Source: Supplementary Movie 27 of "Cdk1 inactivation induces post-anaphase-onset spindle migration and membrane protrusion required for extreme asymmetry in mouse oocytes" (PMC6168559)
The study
The authors film live mouse oocytes, freed of surrounding cells, through the first meiotic division, and test how the spindle, actin and cell-cycle kinases relate to the way the cell divides.

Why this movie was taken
It belongs to a set (Figure 6b) in which oocytes were treated with ML-7 (30 µM), a small-molecule inhibitor of myosin II, added 2 h after germinal vesicle breakdown, before the spindle normally moves away from the cell centre. One oocyte, single panel. Brightfield shows the cell; chromosomes are red (H2B-RFP) and the spindle green (SiR-Tubulin), with overlap yellow; colours are taken from the sister movies. Fluorescence is a maximum projection of a 50 µm confocal stack, one stack every 5 min. The printed clock is hh:mm relative to anaphase onset, from -00:15 to 01:55. No scale is given for the movie.

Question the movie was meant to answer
In an ML-7-treated oocyte, how do spindle position, chromosomes and cell outline change, if at all, around and after anaphase onset?

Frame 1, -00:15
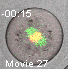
This mouse oocyte is about to split its paired homologous chromosomes in the first meiotic division. The spindle, marked by SiR-Tubulin, has no centrioles; its microtubules organise themselves around the chromosomes, marked by H2B-RFP. From work in untreated oocytes, the spindle assembles near the centre and a cytoplasmic actin network then moves it to the cortex, with myosin II contributing. At anaphase an actomyosin ring pinches off a small polar body beside it, so the egg keeps nearly all its stored cytoplasm. ML-7 was added before that migration, so the movie probes what happens when the spindle enters anaphase with myosin II inhibited. ML-7 blocks myosin light chain kinase and may have other targets.

Fifteen minutes before anaphase onset, the spindle is bipolar but still close to the cell centre, with cytoplasm separating both poles from the cortex. The chromosomes form one mass across its middle, with microtubules extending on either side, consistent with metaphase I. Spindle assembly and chromosome gathering have therefore gone ahead under the drug, while migration has probably failed, although a projection cannot show how close the spindle lies to the cortex in depth. The oocyte is round, with no bulge or furrow.

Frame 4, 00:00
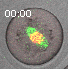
The oocyte has begun anaphase I with its spindle still near the cell centre. The chromosome mass holds its compact metaphase form until five minutes before onset. By 00:00 it has stretched along the spindle axis and looks looser, as expected if homologs are starting to part, although two separate sets cannot yet be resolved. Over the same last step the spindle becomes about a sixth longer and slightly slimmer, probably as its microtubules begin to slide apart.

In mouse oocytes, anaphase I starts when APC/C triggers loss of securin and cyclin B1, freeing separase to cut the Rec8 cohesin that holds homologs together through their chromosome arms. That switch has probably been thrown here, so in this cell it did not wait for the spindle to reach the cortex.

Neither pole moved toward the cortex before onset, which strengthens the case for failed migration. Most of the new length appears at one pole, which now lies somewhat nearer its cortex, but more than a third of a cell radius of cytoplasm still separates them. The cell outline remains round, so no cortical contraction is visible yet.

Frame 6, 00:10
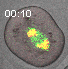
The oocyte has pulled its homologous chromosomes into two sets, and its cortex is beginning to respond. By 00:05 the sets are clearly apart, with microtubules still extending beyond each and only sparse SiR-Tubulin between them. By 00:10 they lie almost at the poles while the spindle has lengthened only modestly, so most of the separation comes from shortening chromosome-to-pole distances (anaphase A). SiR-Tubulin has now filled in between the sets, consistent with a forming central spindle.

The spindle also begins to shift off centre between 00:05 and 00:10: one set advances toward its cortex while the other holds its place. In untreated mouse oocytes a fast post-anaphase migration starts at about this time [PMC7341875], and a weaker form may be acting here.

The cell becomes slightly oval at 00:05. By 00:10 it has lengthened along the spindle axis and its opposite flanks flatten. In other dividing cells, the midzone guides Ect2 and RhoA to build an equatorial actomyosin ring; that probably happens here. The spindle remains well inside the cell, so this early constriction points to a plane across the cell body, rather than a small polar-body site. Some myosin II activity probably persists despite ML-7, perhaps through Rho-dependent kinases. No deep furrow exists yet.

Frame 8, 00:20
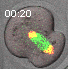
The oocyte is now cutting across its own body with a deep furrow, so the early flattening was the start of cytokinesis. By 00:15 both flanks have indented, and by 00:20 the notches are sharp, facing each other in a plane that crosses the middle of the spindle nearly at right angles. This supports the midzone setting the division plane, and the furrowing suggests that ML-7 has left enough contractile activity, probably residual myosin II.

The spindle meanwhile drifts toward the nearer cortex as it elongates. One chromosome set advances while the other barely moves, so the midpoint between them goes from about a sixth to a third of a cell radius off centre. Anaphase B alone would push both sets outward, so this one-sided motion suggests that the whole spindle is moving as well as sliding apart. Untreated mouse oocytes also migrate their spindle after anaphase onset, and when that movement is too slow the cortex furrows deep in the cell before a narrow protrusion can form [PMC7341875]; this cell resembles that outcome. SiR-Tubulin fills long bundles between the sets but almost disappears beyond them.

The furrow cuts off centre, level with the displaced midzone. The forming lobes are therefore unequal, but the smaller is far larger than a normal polar body. A broad cytoplasmic connection still joins them.

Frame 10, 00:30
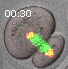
The oocyte closes its furrow onto the central spindle, nearly dividing its cytoplasm in two. By 00:25 the ingression runs far inward, and by 00:30 both sides reach the flanks of the midzone, leaving a bridge about as wide as the microtubule array. The lobes round up either side of a sharp cleft, and the smaller takes roughly a quarter of the visible cell area. Continued ingression argues that enough contractile force survives ML-7 to drive cytokinesis, though separation is not complete.

The spindle keeps elongating steadily, and both chromosome sets now move outward, including the inner one that had barely moved. Each lobe holds one set. From 00:25 a narrow band of weaker SiR-Tubulin crosses the midzone in line with the furrow. It may be the microtubule overlap, where crowded proteins such as PRC1 and centralspindlin can limit dye access, or partly the furrow's brightfield shadow. The bundles are not yet squeezed into a midbody.

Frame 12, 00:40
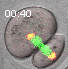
The oocyte's furrow is now compressing the central spindle itself, turning a broad microtubule array into an hourglass. At 00:35 the array is only slightly pinched. By 00:40 its waist is roughly half as wide as the bundles on either side, and SiR-Tubulin still runs through it. This is probably the start of a midbody, with the contractile ring gathering antiparallel bundles whose crosslinkers help anchor it, so ML-7 still has not stopped ingression. A microtubule-filled bridge remains, so abscission cannot be claimed.

The spindle continues to lengthen as the midzone narrows. The set in the smaller lobe moves close to its outer cortex, while the inner set makes no clear outward progress. The weaker midzone band now merges with the dark furrow edges, which favours the shadow explanation.

The lobes press together along a flatter interface, and the smaller becomes half-moon-shaped and angular at one end, probably because the zona pellucida confines both.

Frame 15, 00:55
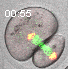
The oocyte has moved from fast ingression to a slower late stage of cytokinesis, with its two lobes held together by a compact microtubule bridge. Spindle elongation has almost stopped: the chromosome sets are scarcely farther apart than at 00:40, so anaphase B is essentially over. In other dividing cells, crosslinkers and motors such as PRC1 and KIF4A limit sliding at the overlap, and a similar brake probably acts here.

The waist tightens more slowly than before, by about a quarter in fifteen minutes, while the bundles on either side become somewhat slimmer, especially in the smaller lobe. SiR-Tubulin still crosses the waist, consistent with a maturing midbody rather than abscission.

The lobes now meet along an almost continuous straight interface. The larger lobe bulges outward beside one end of the cleft and the smaller one loses its sharp corner at the other, probably as cortical tension relaxes and the zona pellucida presses them together. Neither lobe shows regression of the furrow, so ML-7 has not destabilised it so far.

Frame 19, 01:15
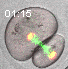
The oocyte has finished separating its chromosomes and is now dismantling the central spindle around the bridge between its lobes. The distance between the two sets holds steady, confirming that anaphase B is over. The microtubule bundles thin on the larger-lobe side first, starting around 01:05 and clear by 01:10, while those in the smaller lobe stay broad until about 01:10 and are tapered and frayed by 01:15. This uneven loss points to depolymerisation or further bundling rather than simple dye bleaching. The waist also narrows, and SiR-Tubulin still crosses it, so the midbody is probably maturing without abscission.

Both chromosome sets stay compact and keep their shapes, with no visible decondensation. Mouse oocytes normally skip interphase between the meiotic divisions, as CDK1 activity recovers and a second spindle forms; tubulin signal overlapping each set might include new microtubules, but no second spindle is resolved.

The lobes keep their sizes and the cleft holds, so the unusually large smaller lobe has persisted under ML-7 so far.

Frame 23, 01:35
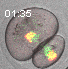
The oocyte takes apart the last microtubule link between its two lobes. The bridge narrows slowly to a thin, broken strand by 01:30, then SiR-Tubulin disappears from the cleft by 01:35, leaving loose tufts beside each chromosome set. Signal near the chromosomes survives, so local disassembly or severing is more likely than bleaching. In other cells, spastin cuts bridge microtubules as ESCRT-III completes abscission. The dark interface now looks continuous, which fits abscission, but a fine membrane bridge could remain unseen.

Both chromosome sets broaden together, slightly at 01:30 and clearly by 01:35, when their outlines turn irregular, with tubulin overlapping them. They stay about as far apart as before. Probably, recovering CDK1 activity is helping new microtubules rearrange the chromosomes for meiosis II; no bipolar spindle is resolved. The matching timing suggests that both lobes follow the same cell-cycle clock, set before they parted. It need not depend on the smaller lobe's size, because chromosomes also rearrange around tubulin in the small polar body of another oocyte from this study. The cleft still holds under ML-7.

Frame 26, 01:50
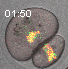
The oocyte's two lobes are loosening their chromosomes out of the compact anaphase sets, most strongly in the smaller lobe. There, by 01:40, part of the set enters the leftover tuft of central-spindle microtubules. At 01:45 a cluster lies near the cleft, and by 01:50 chromosomes form a ragged band from cleft to outer cortex. In the larger lobe the set becomes narrower and more irregular, with one projection, probably a chromosome or small group, reaching sideways.

Plus ends of the old midzone microtubules should point toward the cleft, so kinetochore motors such as CENP-E or chromokinesins may be carrying chromosomes along them. This resembles an early prometaphase II with CDK1 active again, though turning of the set in depth could add to the apparent stretch. SiR-Tubulin mostly overlaps the chromosomes, and no bipolar spindle is resolved.

SiR-Tubulin does not rebuild a bridge across the cleft, and both lobes keep their shapes, so the unequal division under ML-7 appears stable.

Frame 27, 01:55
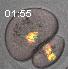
The oocyte ends the movie with both lobes still rearranging their chromosomes around microtubules, probably early meiosis II spindle assembly. In the larger lobe, the sideways projection is drawn into a broader mass, and a second arm appears on the cleft side. The set now curves around SiR-Tubulin and opens toward the cleft. In mouse meiosis I, chromosomes gather around the outside of a growing microtubule mass before they align; something similar may be starting here, although one five-minute step cannot separate it from turning of the set. In the smaller lobe, the chromosomes still stretch from cleft to outer cortex but now narrow between two clumps, so they have not congressed to a plate. Neither lobe shows a bipolar spindle.

The cleft and lobe sizes hold. In this ML-7-treated oocyte, the spindle entered anaphase near the cell centre, shifted toward one cortex only after onset, and was cut by a furrow level with its displaced midzone, producing an oversized smaller lobe. That fits failed migration before anaphase, a late shift too small to make a polar body, and enough contractility left for cytokinesis; one cell cannot exclude off-target effects.

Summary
A mouse oocyte normally moves its meiosis I spindle to the cortex, so that an actomyosin ring guided by the central spindle pinches off a small polar body. In this ML-7-treated oocyte, the spindle was bipolar but still near the cell centre at -00:15, and it entered anaphase there. The homologs separated by 00:05. From 00:05 to 00:20 the spindle shifted toward one cortex while it elongated, carrying the midpoint between the chromosome sets from about a tenth to a third of a cell radius off centre. The flanks flattened by 00:10, and by 00:20 a deep furrow crossed the cell level with the displaced midzone. By 00:40 the furrow had squeezed the central spindle into an hourglass, and elongation then almost stopped. The microtubule bundles thinned from about 01:05, and SiR-Tubulin was gone from the cleft by 01:35, consistent with abscission without proving it. From 01:30 both chromosome sets loosened and rearranged around microtubules, probably an early step toward meiosis II. The oocyte ended as two unequal lobes, each with chromosomes; the smaller held about a quarter of the visible area, far more than a normal polar body.

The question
The movie answers the descriptive question clearly for this oocyte. The spindle lies near the centre before onset (-00:15 to -00:05) and does not migrate; at 00:00 it lengthens, mainly at one end, still well short of the cortex. The chromosomes separate into two sets (00:05 to 00:10), then move farther apart until about 00:40, while the whole array moves off centre. The round outline becomes oval, furrows across the cell body (00:15 to 00:30) and settles into two lobes that persist to 01:55. It answers the causal question only partly. Failed migration is inferred, because filming starts late and a projection hides depth. There is no untreated oocyte in this movie, myosin activity was not measured, and ML-7 may have other targets.

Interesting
1. The spindle shifts off centre only after anaphase onset: between 00:05 and 00:20 one set advances toward the nearer cortex while the other barely moves. Untreated oocytes speed up spindle migration after onset, and slow midzones let the cortex furrow deep in the cell, making large polar bodies [PMC7341875]. Here part of that late movement may survive ML-7, but start too far from the cortex. The motion is clear in projection, its cause uncertain. Test by tracking poles in 3D with actin labelled, with and without Arp2/3 or formin inhibition.

2. The furrow closes quickly despite ML-7. Rho kinase or other kinases may keep enough myosin II active for cytokinesis but not for migration. Ingression is certain, the mechanism a guess. Test by imaging phosphorylated myosin light chain, adding a Rho kinase inhibitor, and comparing Myh9/Myh10 depletion.

3. Both lobes loosen their chromosomes at the same time (01:30 to 01:35), just as the bridge microtubules vanish, so a shared cell-cycle clock may drive both. Large size may not be needed: the small polar body of another oocyte in this study also rearranges its chromosomes around tubulin. Lobe size could still decide whether a bipolar spindle forms. Confidence is moderate, since sets can turn in depth. Test with longer 3D imaging, kinetochore markers and a CDK1 sensor across lobes of different volume.

